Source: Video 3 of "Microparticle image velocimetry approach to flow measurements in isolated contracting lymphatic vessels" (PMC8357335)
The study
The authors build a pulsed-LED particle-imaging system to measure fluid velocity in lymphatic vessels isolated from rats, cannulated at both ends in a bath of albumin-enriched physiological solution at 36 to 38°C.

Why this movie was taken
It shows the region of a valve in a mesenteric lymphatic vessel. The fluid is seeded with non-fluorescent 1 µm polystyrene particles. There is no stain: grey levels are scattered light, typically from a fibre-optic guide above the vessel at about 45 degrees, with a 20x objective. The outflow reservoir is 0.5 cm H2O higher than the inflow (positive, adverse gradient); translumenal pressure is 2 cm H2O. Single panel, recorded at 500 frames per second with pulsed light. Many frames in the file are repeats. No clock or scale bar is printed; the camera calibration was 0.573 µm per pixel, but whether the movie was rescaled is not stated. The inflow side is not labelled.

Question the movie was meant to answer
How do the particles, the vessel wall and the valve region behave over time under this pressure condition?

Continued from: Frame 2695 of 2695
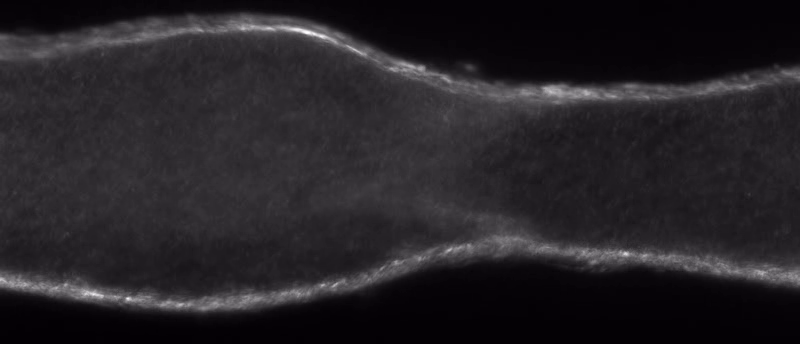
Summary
This collecting lymphatic is both pipe and pump: muscle in its wall squeezes and refills each segment, while leaflets should prevent return. The movie shows one full cycle. Repeated frames make frame numbers unreliable as elapsed time.

At rest the valve stood open and particles drifted slowly from the narrower segment into the bulge, so the narrower segment is the inflow side. From about frame 140 the wall slid toward the bulge; the narrower segment was tightening by frame 271 and the bulge joined by 325. From about frame 250 fluid ran backward through the valve, and between about 320 and 345 this backflow swept the leaflets shut. The two sides then emptied in opposite directions: the bulge forward, the narrower segment backward. The bulge ended about 30% narrower than at rest, and forward ejection died away by about frame 850. The narrower segment relaxed first and refilled against closed leaflets. Between about 1180 and 1220 the leaflets swung apart and a strong forward flow began, peaking near frames 1500 to 1570 while the bulge widened. It faded to the resting drift by about 2300, with the vessel back at its starting shape.

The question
The movie answers most of it. The wall contracts (frames 140 to about 850), relaxes from the narrower segment first (from about 800), then fills to a plateau. The valve is open at rest, shuts just after contraction begins and reopens as the vessel relaxes; leaflet contact is not resolved, but flow on its two sides shows when it seals. Particles move forward slowly at rest, backward briefly at the start of contraction, apart on the two sides of the closed valve, then forward fast during filling. The adverse gradient therefore does not drive backflow through this valve at rest; backflow occurs only before closure, and forward filling carries more than ten times as far. Real speeds cannot be given, because frame timing and scale are uncertain.

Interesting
1. The narrower segment leads both contraction and relaxation, yet the wall first slides toward the bulge. Excitation may cross the valve from the narrower side, or muscle beyond view on the bulge side may act earlier. The order is fairly sure; the cause is uncertain. Calcium imaging of muscle over a longer segment would test it.

2. The valve closes only after a burst of backflow. Models of lymphatic valves predict this, because leaflets that rest partly open need some backflow to close (PMC10044971). The sequence is clear here; how much it costs the pump is not. Tracking particles through the throat at known frame times, at several diameters, would measure the volume lost per beat.

3. Filling runs forward although the outflow reservoir is higher. Suction from the relaxing vessel could do this, as shown by pressure recordings in other isolated rat lymphatics (PMC5608746), and a closed valve downstream may hold the load at rest. This is likely but unproven, and the pressure condition was assigned by file order. Pressure measured on both sides of the valve would settle it. The same flow also explains away the darker lumen on the narrower side: the fluid crosses freely into the brighter bulge, so the step is probably optical, from leaflet scatter or vessel depth, rather than a lack of mixing.

